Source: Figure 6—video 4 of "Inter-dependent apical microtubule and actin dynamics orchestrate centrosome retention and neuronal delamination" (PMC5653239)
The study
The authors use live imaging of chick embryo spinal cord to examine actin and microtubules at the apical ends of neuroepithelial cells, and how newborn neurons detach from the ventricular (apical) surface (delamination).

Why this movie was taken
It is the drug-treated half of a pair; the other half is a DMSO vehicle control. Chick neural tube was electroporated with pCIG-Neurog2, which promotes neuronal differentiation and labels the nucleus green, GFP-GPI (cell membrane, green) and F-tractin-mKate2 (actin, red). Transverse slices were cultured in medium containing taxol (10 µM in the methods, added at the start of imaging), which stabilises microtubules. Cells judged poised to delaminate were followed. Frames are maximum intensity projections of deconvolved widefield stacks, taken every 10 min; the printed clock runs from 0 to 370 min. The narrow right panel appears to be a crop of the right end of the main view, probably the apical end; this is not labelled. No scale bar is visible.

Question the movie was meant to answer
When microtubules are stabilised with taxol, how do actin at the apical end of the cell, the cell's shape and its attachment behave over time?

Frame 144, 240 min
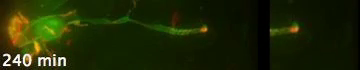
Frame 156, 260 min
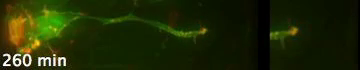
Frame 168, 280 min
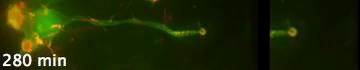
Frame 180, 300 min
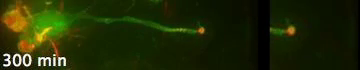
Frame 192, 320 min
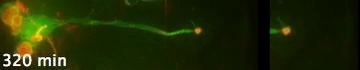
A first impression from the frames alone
Beaded or twisted, rope-like F-tractin/GFP-GPI pattern in the terminal process. Seen: from about 230 min the last stretch before the endfoot is not evenly labelled. It carries a row of closely spaced bright dots or oblique bands, clear at 240-290 min and again at 330-360 min. It was smooth before 130 min, and the more proximal process stays smooth. The pattern follows the splayed, thickened membrane of 150-210 min. Inference: it could be membrane and cortical actin wound around a stiff microtubule bundle, pearling of a process carrying excess membrane, or an actin-cuff array. The notes recorded only that F-tractin was strung along this stretch. Persistence through bending and shifting speaks against random noise, but deconvolution and video compression can create dotted lines.

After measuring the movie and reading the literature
Beaded end of one taxol-treated cell process
In one taxol-treated chick neural cell, the last 9 micrometres of the process before its apical tip looks dotted for about two hours; the cause is untested, but the coarse focus steps of the microscope stack could produce such dots from a smooth, tilted process.

What decides this case could not be tested: the original z-stack, which would show whether successive dots lie in successive focal sections, is not available. The pattern is therefore seen, and its cause inferred.

A newborn neuron in the chick spinal cord normally constricts its apical process behind the endfoot and detaches. This taxol-treated cell stays attached while its tip is drawn back. From about 230 to 360 min the last 9 µm or so before the endfoot carries dots about 4.25 px apart, first as a ladder and later as a single row. Spacing is regular in 7 of 14 late images, 0 of 8 early ones and 1 of 14 in the process nearer the cell body. All come from one cell. The pattern follows neither the pixel nor the block grid, recurs in the enlarged panel, and exceeds what a smooth line on the same path gives. Single dots cannot be followed between images. Raw unevenness is similar in a DMSO process (4.4% against 5.3%); only regularity sets this stretch apart.

The best-supported explanation is optical. The Methods give sections 1.5 µm apart, and the movie shows maximum projections. A smooth tube climbing through such a stack at 45 degrees comes into focus once per section. In simulation this gives dots 4.5 px apart with about 2.3% contrast; finer sections or no tilt remove them. With the Figure 6C bar, the observed spacing is about 1.4 µm.

This match is consistent but not decisive. Tilt was free to vary, contrast depended on assumed blur, gaps are less even than constant tilt predicts, and the endfoot did not look ring-like in 13 of 14 images at 230-360 min, so that sign of tilt failed. I put sampling at about 50%.

Real beading is about 20%: the process shortens and its membrane splays before the dots appear, and pearling is known in axons (abstract). The stretch also looks richer in F-tractin. A wrap around stiff microtubules has no direct support, since tubulin is not labelled. None of five other movies repeats the row; a thickened taxol process in Figure 8 video 4 is regular in 0 of 11 images. No second taxol and F-tractin movie exists.

The paper's text and Figure 6C do not mention the dots. The nearest other paper opened, PMC8995095, describes lateral protrusions of these endfeet; its passages I read describe no beaded process.

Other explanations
1. Real beading or pearling of a shortened process with excess membrane, about 20%. For: the tip moves back from x 244-249 to about 201-208 px, and splayed, thickened membrane precedes the dots; pearling is known in axons. Against: no dot tracked between images; 0 of 11 images regular in the similarly thickened taxol process of Fig 8 video 4.
2. Folds, protrusion bases or actin patches, about 12%. For: thin protrusions leave this stretch at 170, 180, 220 and 260 min, and it looks yellower, so F-tractin is probably enriched. Against: protrusions are few and transient, not one per dot.
3. Membrane and actin wound round a stiff microtubule bundle, about 7%. For: ladder or oblique bands at 240-280 min. Against: tubulin not labelled in this cell; obliquely cut tubes could also give a ladder.
4. Video coding or pixel grid, under 3%: checks argue against it. Deconvolution effects cannot be excluded, since both panels come from the same deconvolved data.

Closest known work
Nearest opened besides the source: PMC8995095 (keyword passages only). Same: chick spinal cord neuroepithelial endfeet, membrane protrusions dependent on actin and not on microtubule dynamics, 10 µM taxol. Differs: en face endfeet, 1 h, 0.5 µm sections; the passages read describe no beaded process.
PMC5653239 (source, opened): same cell; no beading reported.
PMC11706780 (abstract only): axon pearls about 200 nm wide set by membrane mechanics; different cell, scale and drug.
PMC7252506, PMC7892903 (abstract openings only): neuronal detachment; no beading there. PMC9119453 (abstract opening only): projection of widefield stacks.
Left as new: only the description of a dotted row in one cell; a biological cause is not shown. My searches were few and cannot exclude earlier reports.

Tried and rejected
Video-block, pixel-grid and staircase origins. Tracking of single dots between images: not demonstrated. Broad-band contrast and peak counts did not separate early from late because slow brightness changes dominated; a narrower filter did, chosen after that failure. Endfoot ring index as a sign of tilt: did not support tilt during the dotted period. Automatic nuclear position jumped to the image edge and was discarded. Chroma spectrum not decisive. One montage cropped too low and redone.

